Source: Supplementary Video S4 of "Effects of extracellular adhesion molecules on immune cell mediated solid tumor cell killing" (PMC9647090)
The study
The authors place single immune cells with single solid tumor cells in microwells coated with either fibronectin (FN, promotes cell adhesion) or bovine serum albumin (BSA, prevents it), and test by live imaging whether tumor cell adhesion affects how immune cells interact with and kill them.

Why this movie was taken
It is the FN example for T cells. One mouse OT-1 T cell (recognises ovalbumin; yellow outline) shares an FN-coated microwell with one B16F10-OVA mouse melanoma cell expressing ovalbumin (blue label, white outline). Tumor cells had about 3 h to settle before T cells were added. The blue is probably the CellTrace Far Red dye overlaid on a transmitted-light image. The medium contained SYTOX Orange, a dead-cell dye; whether that channel is displayed is unsure. Single panel, 40X widefield; well about 50 x 45 µm. 57 frames, 5 min apart, clock hh:mm from 00:00 to 04:40. Scale bar 10 µm.

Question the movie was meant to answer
How do the T cell and the tumor cell behave over time in an FN-coated well, in position, contact and shape, and does the tumor cell's state change?

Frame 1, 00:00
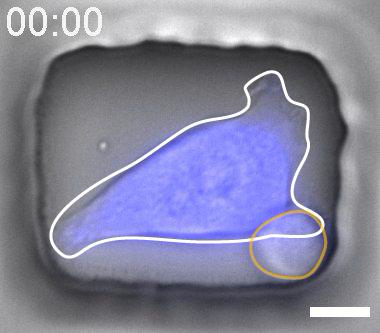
The melanoma cell is alive-looking and firmly spread, and the OT-1 T cell is already touching it at the start of filming. On fibronectin, melanoma integrins are known to bind the coating and link it to actin, so the cell flattens and pulls against its anchor points. That fits what is seen here: the cell stretches about 45 µm across the well, tapering to one end and extending thin processes toward the other walls. The tracking dye, probably filling the cytoplasm, is strong in the thick body and faint in these flat processes. That strong filling suggests an intact membrane, although the dye display is close to its ceiling in the body and would hide a small loss.

The T cell is compact and nearly round, about 12 µm across, and overlaps one of the tumor cell's processes in a corner. It shows no clear leading edge or tail, so it is probably not crawling now. Overlap in a widefield projection cannot tell whether it sits on, under or beside that process, nor whether a synapse has formed.

In general, an OT-1 receptor that recognises ovalbumin peptide on MHC class I (H-2Kb) triggers synapse formation and delivery of perforin and granzymes, or Fas ligand. The experiment asks whether a strongly adherent target changes how the T cell searches, holds contact and kills. Detachment, rounding, blebbing or dye loss would suggest injury.

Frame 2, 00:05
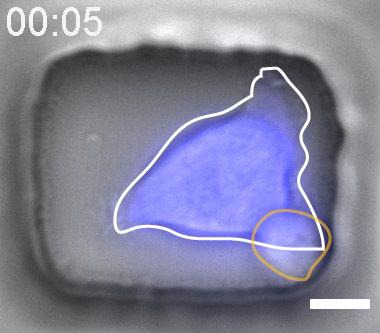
The melanoma cell has let go at one end and pulled its long tail in. The tapered tip farthest from the T cell retracts about 10 µm in five minutes, shortening the cell from roughly 45 to 35 µm, while the opposite processes stay extended and the thick body barely moves. Such a fast, one-sided change suggests that integrin adhesions at the tip released and actomyosin tension drew the tail in, as at the rear of migrating cells. Faint wisps just beyond the new tip may be retraction fibres or thin membrane still attached.

An early response to T-cell attack is possible, but the cell keeps its dye, shows no blebs and remains spread elsewhere, so ordinary remodelling is the simpler reading.

The T cell stays in the same corner, still overlapping the tumor cell, but is less round and now tapers toward the corner. Its cortex is therefore active, perhaps beginning to polarise or conforming to its neighbour and the wall; a synapse cannot be inferred.

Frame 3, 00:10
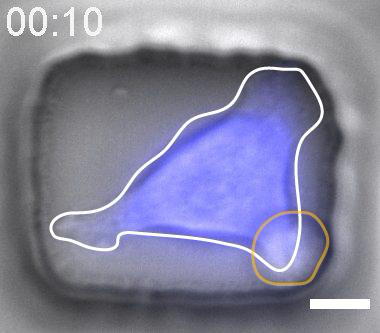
The melanoma cell now reaches back across the space its tail left. A thin, faintly dyed process runs about 10 µm from the same end, while the dye-rich body stays put. If it is new growth, it advanced about 2 µm/min, plausible for a lamellipodium driven by Arp2/3-branched actin and gripping fibronectin through fresh integrin contacts. At the opposite corner, the process away from the T cell has broadened into a fan, also consistent with active protrusion.

The quick return weakens my earlier account of tail release: the wisps seen then may have been thin membrane that stayed attached and fell outside the drawn outline. Either way, the cell is still spread and dye-filled, without blebs, which argues against early injury.

The T cell keeps its corner and its overlap with the tumor cell but has lost its taper and is rounder, so that shape change did not become lasting polarisation. The tumor edge beneath it is too indistinct to say whether the contact changed.

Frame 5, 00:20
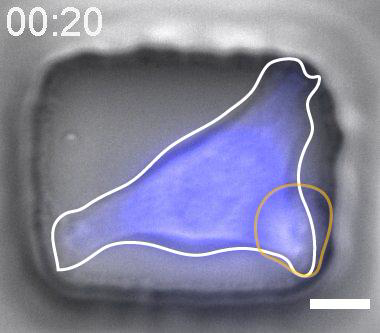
The melanoma cell is consolidating its hold on the fibronectin. The process that returned to the far end has stayed and widened from a strand 4-5 µm across to a foot about 8-9 µm across, with more dye in it, so cytoplasm has probably followed the thin protrusion in. That persistence suggests its new integrin contacts are holding. At the corner away from the T cell, the fan did not spread further but narrowed over ten minutes into a tapered arm reaching a little deeper into the corner. The cell is now roughly three-armed with shallowly curved edges between its tips, as expected if actomyosin pulls between anchor points.

The T cell moves further over its target while changing shape. It broadens to about 16 by 13 µm by 00:15, then its centre shifts about 4 µm along the tumor cell's flank in the last five minutes, its narrow end staying in the corner. The part of it lying over the tumor cell rises from under half to about three-quarters. The taper's return suggests repeated probing or early polarisation, though confinement could also shape it. The target still shows no blebbing, rounding or obvious dye loss.

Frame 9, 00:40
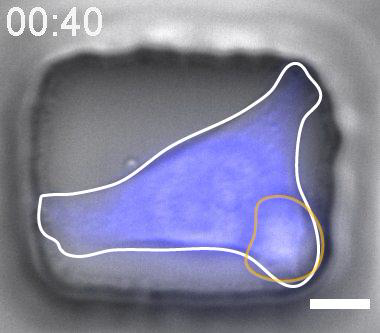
The melanoma cell is strengthening its grip on the fibronectin while the T cell makes a short excursion and comes back to its corner. The far foot fans out to about 13-14 µm within five minutes, then settles near 8-10 µm against the wall as the dye fills in behind it. This suggests quick lamellipodial spreading, then selective retention of the parts with stable adhesions. The arm in the opposite corner stays anchored, but its broad tip narrows late in the interval, so protrusion there is probably waning while tension holds the arm taut.

The T cell creeps about 2 µm farther along the flank by 00:25, then returns 3-4 µm toward its corner by 00:40, ending only 1-2 µm farther in from the side wall and without its taper. So neither the movement nor the polarity lasted. Nearly all of it now overlaps the target, mostly gained after 00:30, when the tumor process in that corner also appears wider. The T cell's own optical edge makes that widening uncertain. Forty minutes of contact fits sustained engagement, but confinement could also hold them together. The target shows no blebbing, rounding or clear dye loss, so there is no visible sign of killing yet.

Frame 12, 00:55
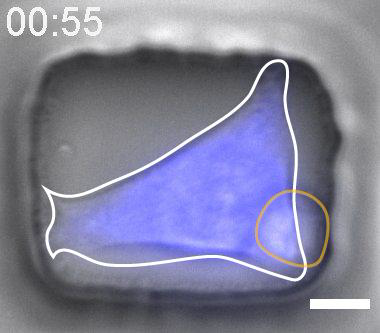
The melanoma cell's two outer grips are being reworked while the cell stays anchored and under tension. The arm away from the T cell briefly fans to about 7 µm at 00:45, then narrows to a 4-5 µm finger and shifts a few micrometres away from its corner. The far foot narrows to a single blade about 5 µm wide at 00:45, still reaching the wall, then widens again to about 9-10 µm. By 00:55 the middle of its leading edge lies 2-3 µm farther back and bows inward between two sharp points. That shape is known from cells whose actomyosin contracts between adhesions, so the points probably still grip fibronectin while the membrane between them has let go. My waning-protrusion reading of the arm was premature, given its brief re-spreading.

The T cell passes through a pointed shape and rounds up again, about 2 µm closer to the side wall and 2 µm farther from its corner. Its overlap with the target drops from nearly all to roughly half, partly because the tumor edge there also retreats, so the earlier gain was not lasting. The contact persists, and the target still shows no blebbing, rounding or clear dye loss.

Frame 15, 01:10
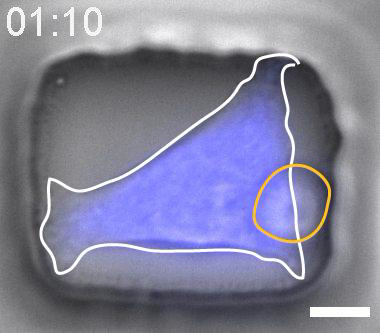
The T cell is crawling slowly along the melanoma cell's flank, out of the corner where it had spent most of the first hour. It shifts about 4 µm by 01:05, lengthening slightly and pointing toward the tumor body, then stops and rounds up. At roughly 0.4 µm/min it is far slower than freely searching T cells, which are known to cover several micrometres per minute. It keeps about half its area over the target, so it is probably still adherent, though this need not mean a synapse. Leaving the corner weakens confinement there as the explanation for its long stay.

The melanoma cell renews its grips, so the trimming noted earlier was temporary. Its far foot first narrows and blunts, then widens steadily to about 16 µm, and the opposite arm broadens and hooks into its corner. The process vacated by the T cell stays anchored as a sharp spike, while the long edge beside it bows inward, consistent with actomyosin tension between fibronectin adhesions. The dye-filled, bleb-free target shows no visible injury.

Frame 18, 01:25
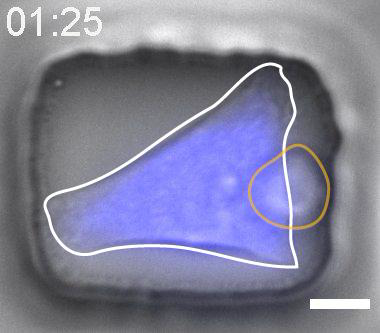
The T cell keeps working along the melanoma cell's flank, but haltingly. It advances about 2 µm farther from its original corner, slips most of the way back by 01:20, then advances again, for a net gain of 2-3 µm. It is drawn to a blunt point during each advance and rounds up between them. Repeated cortical protrusion against a persistent attachment would explain this; about half its area still overlaps the target. It is scanning in place rather than leaving, though a stable synapse cannot be shown.

The melanoma cell reins in its extensions, so the grip renewal at 01:10 was short-lived. Its far foot narrows from 16 to about 10 µm with a partial rebound at 01:20, the opposite arm loses its hook at once, and the spike the T cell left shortens about 2 µm only in the last step. The arm meanwhile broadens into a thin, dye-poor margin facing the T cell, probably a lamellipodium. Modest retraction with continued protrusion looks like remodelling; retained dye and no blebs give no sign of death.

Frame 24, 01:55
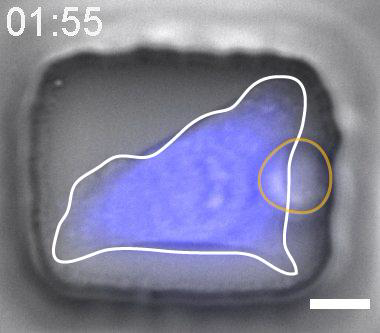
The T cell remains tethered to the melanoma cell's flank, supporting scanning in place over departure. It rounds up and slips back about 1 µm by 01:35, jumps 2-3 µm farther from its original corner by 01:40, then barely advances. By 01:55 it is compact and round, with slightly under half its area over the target. A held adhesion could explain this; whether it is a synapse remains unresolved.

The melanoma cell keeps its span but redistributes its grip. Its far foot's front splits into two lobes around 01:40, probably from uneven adhesion release, and by 01:55 is a taper. In the last five minutes the long free edge turns wavy, with a thin, dye-poor margin pushing out about 2 µm beside the foot, while the opposite arm shortens and broadens again. Local lamellipodial protrusion, or eased tension along that edge, would fit. These broad lobes are not rounded blebs, and the dye remains, so death is not apparent.

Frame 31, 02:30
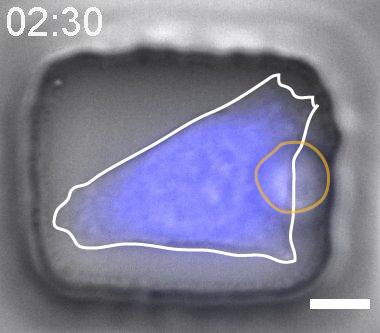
The melanoma cell stays well anchored and again pulls its long free edge taut. The wavy margin noted at 01:55 straightens within five minutes, so it was a brief protrusion or slackening, not lasting spread. The arm away from the T cell widens into a thin, dye-poor fan about 11 µm across by 02:05, probably lamellipodial, and its front then tilts toward the side wall nearer the T cell. By 02:30 that front is ragged and bowed inward between two points, as if membrane were withdrawing between remaining adhesions. The far foot pulls in 2-3 µm by 02:10, then reaches back and ends narrower.

The T cell slides about 3 µm back toward its original corner by 02:10, drawn to a point over the tumor body, then returns and rounds up almost where it began. About half of it overlaps the target throughout, again suggesting motion around a held attachment, though not proving a synapse. After two and a half hours the target remains spread, dye-filled and bleb-free, without visible killing.

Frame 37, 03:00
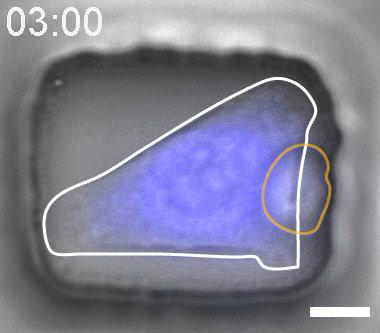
The melanoma cell is spreading its thin margins while its thick body draws together in the middle. Its far foot broadens from a taper to a blunt front by 02:35, turns ragged and pulls back briefly at 02:55, then reaches about 2 µm outward by 03:00. The dye does not follow this time: the foot is now mostly dye-poor and the dye-rich body is shorter, so the foot is probably flat lamella while cytoplasm is held centrally. The opposite arm alternates between a smooth fan (02:40, 03:00) and a bowed or ragged front. Repeated actin protrusion and adhesion release would explain this, though the traced edge is uncertain where dye is faint. The spike at the T cell's original corner lengthens slightly and ends as a small foot.

The T cell rocks 2-3 µm along the flank, ending stretched to about 15 µm with half of it over the target. This extends the tethered scanning without proving a synapse. The more compact body is not rounding up, since the cell keeps its span and its dye, with no clear sign of killing.

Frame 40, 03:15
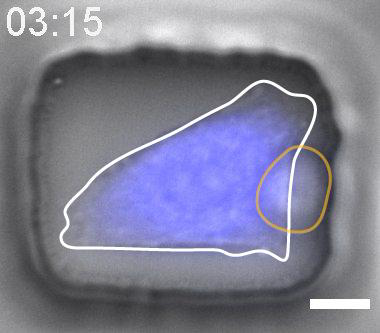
The melanoma cell gives up the thin lamella it had just pushed out at its far foot. The foot pulls back about 3 µm, mostly by 03:10. It ends narrower, at about 6 µm, with a small notch between two points, probably where adhesions still grip fibronectin while actomyosin draws in the membrane between them. Dye-rich cytoplasm now lies closer to the tip, so the central gathering noted at 03:00 was temporary. The opposite fan breaks into points by 03:05, then partly refills, again suggesting uneven release and renewed protrusion. The small foot at the T cell's original corner sharpens into a spike and shortens by little more than 1 µm over the interval.

The T cell rounds up, then at 03:10 shifts about 1 µm toward the fan while narrowing on that side, with about two-thirds of its area briefly over the target. By 03:15 it has slipped back and under half overlaps. That still fits a tethered contact with the T cell moving about it. The target has shortened slightly, but its retained spread and dye, without blebs, favour remodelling over death.

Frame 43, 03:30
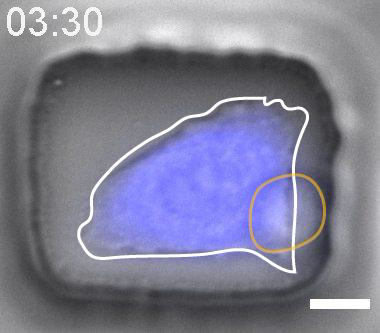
The melanoma cell is drawing in both outer arms at once and becoming more compact. The far foot shortens about 3 µm at a steady pace to a small rounded toe, and dye-rich cytoplasm retreats with it. The opposite fan withdraws 2 µm, re-extends as two points at 03:25, then withdraws again to a ragged front. The long free edge, usually straight or bowed inward, now bulges outward, as expected if adhesions at its ends are yielding and the edge is less taut. Partial rounding, as early injury or cell division could cause, is possible, but the dye is retained, no clear blebs appear and the spike at the T cell's original corner lengthens about 2 µm, so remodelling remains simpler.

The T cell holds still until 03:20, then slides about 4 µm back toward that corner and slightly onto the target, its overlap rising from about half to nearly 60%. This is one of its longer excursions, but contact persists, which fits tethered scanning without establishing a synapse.

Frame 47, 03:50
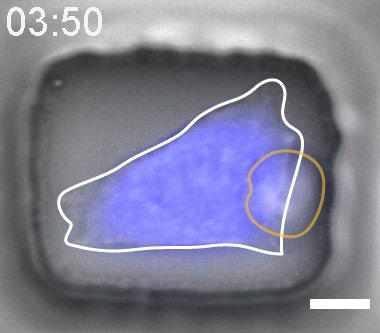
The melanoma cell reaches outward again without fully spreading: its arms re-extend, so it is not simply rounding, but its outline stays small. Its far foot holds until 03:35, then advances in two steps totalling about 3 µm, ending as a dye-poor front notched between two points. The opposite fan narrows into a rounded finger reaching about 3 µm farther, leaving a shoulder beside the T cell. The bulging free edge is straight by 03:40, as expected when end adhesions grip fibronectin and actomyosin tension returns. The spike at the T cell's original corner meanwhile shortens about 3 µm, so grip is being redistributed. The cell now covers about 730-740 µm², slightly less than at 03:30 and below the 820-840 µm² typical of the first three hours, so the contraction has not been undone. Dye retention and the absence of blebs still argue against death.

The T cell returns about 4 µm along the flank within five minutes, undoing its last excursion, then stays put. Its side over the target becomes indented from 03:45, possibly two cortical lobes. Overlap dips below half, then recovers as the target's edge shifts, consistent with a persistent contact but not proof of a synapse.

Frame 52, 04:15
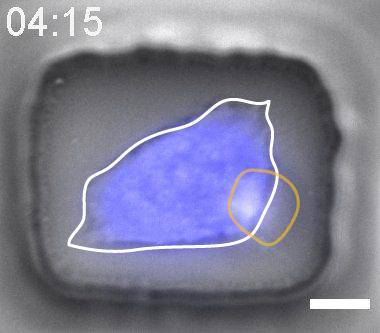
The melanoma cell is losing its grip on several sides and drawing into a more compact body. The spike at the T cell's original corner is gone by 04:00 and does not return, leaving a rounded edge. The opposite finger withdraws about 3 µm by then, and after 04:05 the far foot and the T-cell side also pull in. The cell's longest dimension falls from about 45 to 41 µm and its projected area by about a sixth, to some 610 µm², continuing the shrinkage that began around 03:15. Contraction outpacing adhesion to fibronectin would explain this. Early injury or pre-division rounding is possible, but two points remain anchored and the dye is retained. Small lobes at the foot at 03:55 are gone by 04:00 and are not convincing blebs.

The T cell climbs further onto the target by 04:00, with about three-quarters overlapping, then slips back and points toward the tumor body at 04:10. By 04:15 it has moved about 4 µm inward overall, keeping roughly half its area over the retreating edge. Following the target away from the wall strengthens the case for real attachment, by traction or active crawling, though not for a synapse.

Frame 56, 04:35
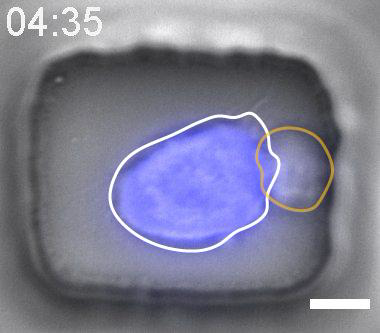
The melanoma cell has lost both outer grips on the fibronectin and is partly rounding up. Its far foot blunts by 04:20 and is gone by 04:25, leaving a smooth, rounded end, while the opposite arm retracts 3-4 µm to a small knob. A thin strand beyond that knob reaches almost to the arm's former tip, probably a retraction fibre still attached there. The cell now spans about 28 µm, more compact than at any time before. Early T-cell injury, pre-division rounding or strong contraction could all explain this. In HeLa cells retraction fibres form in both mitotic and non-mitotic rounding, but their tips stay put mainly in mitosis [PMC10165398], so a fibre tip left in place leans slightly toward mitotic entry. Retained dye and no blebs mean death is not shown.

The T cell drifts outward until 04:25, then moves about 4 µm along the flank toward the arm and on to the side wall. Its overlap falls from half to about a fifth, with its inner face indented. Contact is narrowing, which weakens the idea that it follows the target, but it has not visibly detached.

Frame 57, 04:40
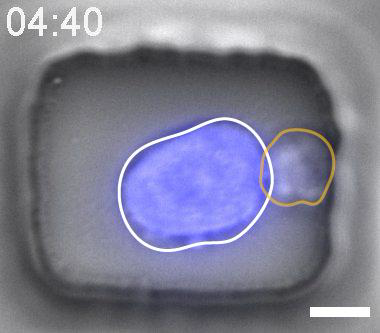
The melanoma cell completes the collapse of its spread shape, ending the movie as a compact, nearly oval body. The last knob of the arm merges into a smooth edge and the strand beyond it is no longer visible, so that fibre probably let go of the fibronectin or was reeled in. The span shrinks from about 28 to 26 µm, and dye fills most of the outline. Cortical actomyosin tension now probably outweighs adhesion, although some basal attachment may remain.

The T cell stays between target and side wall, its inner indentation gone and a shallow notch formed on the side facing its original corner. Its overlap falls to about a tenth, mainly because the target's edge withdraws, further weakening the idea that it follows the target.

Contact has narrowed without visible separation. Rounding after hours of contact could be early injury, but mitotic entry or strong contraction remain possible; retained dye and no clear blebs leave killing unshown.

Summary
An OT-1 T cell receptor that recognises ovalbumin peptide on H-2Kb can, in general, trigger killing through a synapse. Fibronectin gives melanoma integrins anchor points for spreading. Here the melanoma cell held a tensed, roughly three-armed shape for over three hours, its longest dimension mostly 47-54 µm and its area about 820-840 µm². It repeatedly extended and withdrew thin processes while its dye-rich body stayed in place, probably by cycles of actin protrusion, adhesion and contraction.

The T cell was in contact from 00:00. It stayed around one corner until about 00:55, with one short excursion at 00:25, crept along the target's flank by 01:25, then mostly rocked 2-4 µm back and forth with about half its area over the target.

From about 03:15 the melanoma cell slowly shrank. It re-extended its arms by 03:50 but did not regain area. It lost the spike at the T cell's original corner by 04:00, its far foot by 04:25 and its last arm by 04:40, ending as a 26 µm oval covering about half its former area. T-cell overlap fell to about a tenth, without visible separation.

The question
The movie answers this partly. Position, contact and shape are clear. The T cell kept projected contact in every frame and moved only along one side of the target (00:00, 00:40, 01:55, 03:30), staying compact apart from brief tapering. The tumor cell stayed spread for over three hours, contracted slowly, then rounded within about half an hour (04:10-04:40), so its adhesive state did change.

Whether it was injured is not answered. It kept its dye and showed no convincing blebs, but the dye display is near its ceiling in the body, so only a large loss would show, and filming ends just after rounding. The lack of a dead-cell signal says little. In the companion BSA movie, a never-spread target about 15 µm across fades, then swells to 25 µm and loses most of its dye by 02:45 beside its T cell, probably lysis, yet no dead-cell signal appears there either. Nothing like that swelling occurs here. Overlap cannot prove a synapse, and one pair per coating cannot establish what fibronectin does.

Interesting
First, adhesion was lost in sequence, after about an hour of slow contraction. This could be a sublethal hit or mitotic entry. A retraction-fibre tip left in place leans slightly toward mitosis, as reported for HeLa cells [PMC10165398]. I am confident of the rounding but not its cause. Longer filming with a caspase reporter and a histone marker, plus ovalbumin-negative targets, would separate these.

Second, the T cell oscillated around the flank for hours instead of leaving or settling. It may have been tethered through LFA-1 or its receptor without a stable synapse, though confinement between target and wall could contribute. I am moderately sure of tethering. Calcium and actin reporters, LFA-1 blockade and larger wells would test it.

Third, contact shrank as the target rounded, and the T cell did not follow. Flat tumor margins may supply much of the contact area, so spreading could set contact size. This is tentative, since projection exaggerates overlap. Confocal imaging while releasing integrins or inhibiting myosin would test it.

